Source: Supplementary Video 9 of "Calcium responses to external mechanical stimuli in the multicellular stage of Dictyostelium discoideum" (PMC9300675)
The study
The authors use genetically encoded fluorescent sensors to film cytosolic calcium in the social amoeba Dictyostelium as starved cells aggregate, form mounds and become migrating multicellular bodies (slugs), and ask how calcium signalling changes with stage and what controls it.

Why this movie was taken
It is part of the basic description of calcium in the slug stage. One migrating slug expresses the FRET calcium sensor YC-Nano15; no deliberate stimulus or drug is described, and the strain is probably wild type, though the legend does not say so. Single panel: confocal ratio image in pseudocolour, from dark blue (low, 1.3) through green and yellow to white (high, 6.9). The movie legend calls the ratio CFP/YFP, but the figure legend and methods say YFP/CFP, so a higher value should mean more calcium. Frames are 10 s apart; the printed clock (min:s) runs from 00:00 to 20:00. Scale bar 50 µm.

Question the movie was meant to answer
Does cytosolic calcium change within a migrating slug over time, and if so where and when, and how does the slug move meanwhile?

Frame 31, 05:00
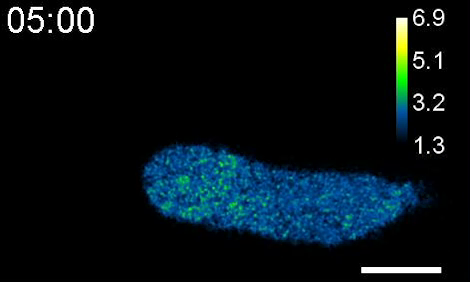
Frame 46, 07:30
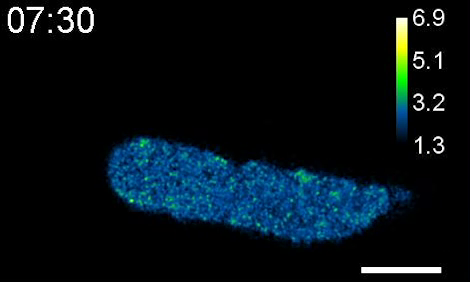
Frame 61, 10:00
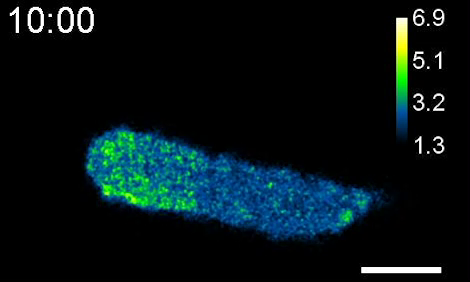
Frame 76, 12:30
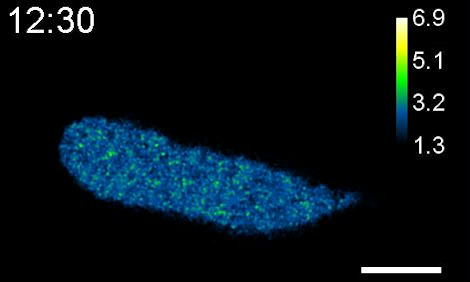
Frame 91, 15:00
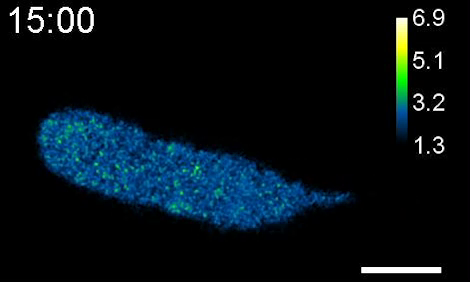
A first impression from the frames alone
The tip changes shape just before its cells fire, suggesting a mechanical or contact trigger. At 09:00 the tip is a smooth dome. At 09:40 its lower corner already looks cut off and angular, while calcium is still at rest. At 10:00 the lobe fires, most strongly along this lower edge. From 10:10 to 11:20 the tip stays blunt and uneven, and by 12:00 it is a smooth dome again and crawling fast. If the shape change really comes first, calcium may be a response to altered tip contact or to stalling rather than the cause of the halt. Calcium responses to mechanical stimulation are known in slugs (PMC11274586), but no stimulus is described here. Contact with the substrate, an obstacle or the sheath is a guess.

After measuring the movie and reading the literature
Slug tip reshapes before calcium fires
In one crawling slime-mould slug, the outline of the front end lost its smooth dome before 2 of 2 calcium bursts, clearly for the first and only on some measures for the second; the paper already attributes such bursts to the slug bumping into a surface.

The claim that a contact triggers the burst cannot be tested in this movie, which has no transmitted light and no side view. What can be tested is the order of events, and it holds only in part.

In one slug the tip outline departed from a smooth dome before 2 of 2 bursts. At the second, the one reported, the lower front flank flattened from about frame 57 while the front ratio was flat near 2.4 until frame 60, then jumped to 2.91. With a 45-pixel tip window this holds at 3 of 3 thresholds and no quiet window matches it. It is fragile: with shorter or longer windows up to 8 of 63 quiet windows match on the lower flank, and up to 21 of 63 on the whole-tip measure, with a few similar changes that led to no burst. At the first burst, which the first reader did not examine, the tip narrowed to a snout from about frame 7 and the ratio rose at frame 13. That change is robust for the whole tip in 9 of 9 settings, but the edge also blurred, so tilt or focus change is likely. The two precursors are not alike.

The lower side fired more strongly, but the brightest zone lay behind the cut corner. A sudden stall did not come first: the tip slowed gradually, and the true halt followed the ratio rise in 2 of 2 bursts.

Other movies make contact a fair inference. In Videos 10 and 11 the part that loses its dark rim fires in the same frame; in Video 13 a needle touch fires the tip. None of the three reliably shows a shape change beforehand. Contact and firing fall within 20 s there, so the earlier reshaping in Video 9 is better read as approach or tilt than as touch. An internal motility rhythm remains possible: slug cells change speed periodically, and one group reports cAMP waves from slug tips.

The authors already say that bursts occur when the slug touches agar and that occasional bursts reflect bumping of the tip between agar and glass. Fig 2b plots this slug's ratio and velocity, with an unremarked dip; nothing read or viewed there measures tip contour or marks contact in Movie 9. Searches found no report of a contour change before slug calcium bursts.

So the explanation is the authors' own. What is left is small: two events in one slug, with measures chosen afterwards, one of them fragile. Filming transmitted light or a side view with calcium would settle it.

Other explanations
1. Tilt or focus change in one confocal plane, no causal role (about 0.2). For: halo roughly doubles before the first burst. Against: tip halo unchanged before the second. May overlap with contact.
2. Internal motility rhythm or turning alters the tip and calcium (about 0.15). For: gradual slowing before the second burst; axis turns from 21 to 28 deg after it; slug cells show periodic speed, 5.32 +/- 1.09 min, without detected cAMP oscillation (PMC6345914), and another group reports cAMP waves from the slug tip every 4-5 min in new slugs (PMC6478855). Against: only two bursts, 8 min apart, then none for 10 min.
3. Chance shape fluctuation, at least for the second burst (about 0.1). For: false alarms and window dependence.
4. Hidden earlier calcium drives the shape: unlikely, ratio flat until frame 61, but a small rise inside noise is not excluded.
5. Sudden stall triggers calcium: not supported; the halt follows in 2 of 2.
6. Segmentation artefact from brightening: cannot explain frames 57-60, when brightness was flat.

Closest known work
Nearest: PMC9300675 (source, opened): same contact trigger, with contact marked in other slugs and touch tests. Left as new: only the tip outline change before firing in Movie 9, and the order calcium then halt.
PMC11274586 (review, opened at passages): restates mechanical calcium responses and later speed increase; no tip contour.
PMC6345914 (opened at passages): same group; periodic slug cell speed without cAMP oscillation; no calcium.
PMC6478855 (opened at passages): cAMP waves starting at slug tips; no calcium or contour in the passages read.

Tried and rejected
Changing tip window and threshold (9 settings): first burst robust on whole tip and upper flank, second only at 45 px and partly at 30 and 60 px. Convex deficit: noisier, and rises mainly during the second burst. Width 8 px behind tip: uninformative. Local calcium pre-rise: none. Video 10 tip tracking: tip core brightens from 71 to about 100 before contact, but the crop is cut by the panel edge, so not counted. Lab-frame contours: no fixed obstacle line. Near-duplicate frames: none flagged.

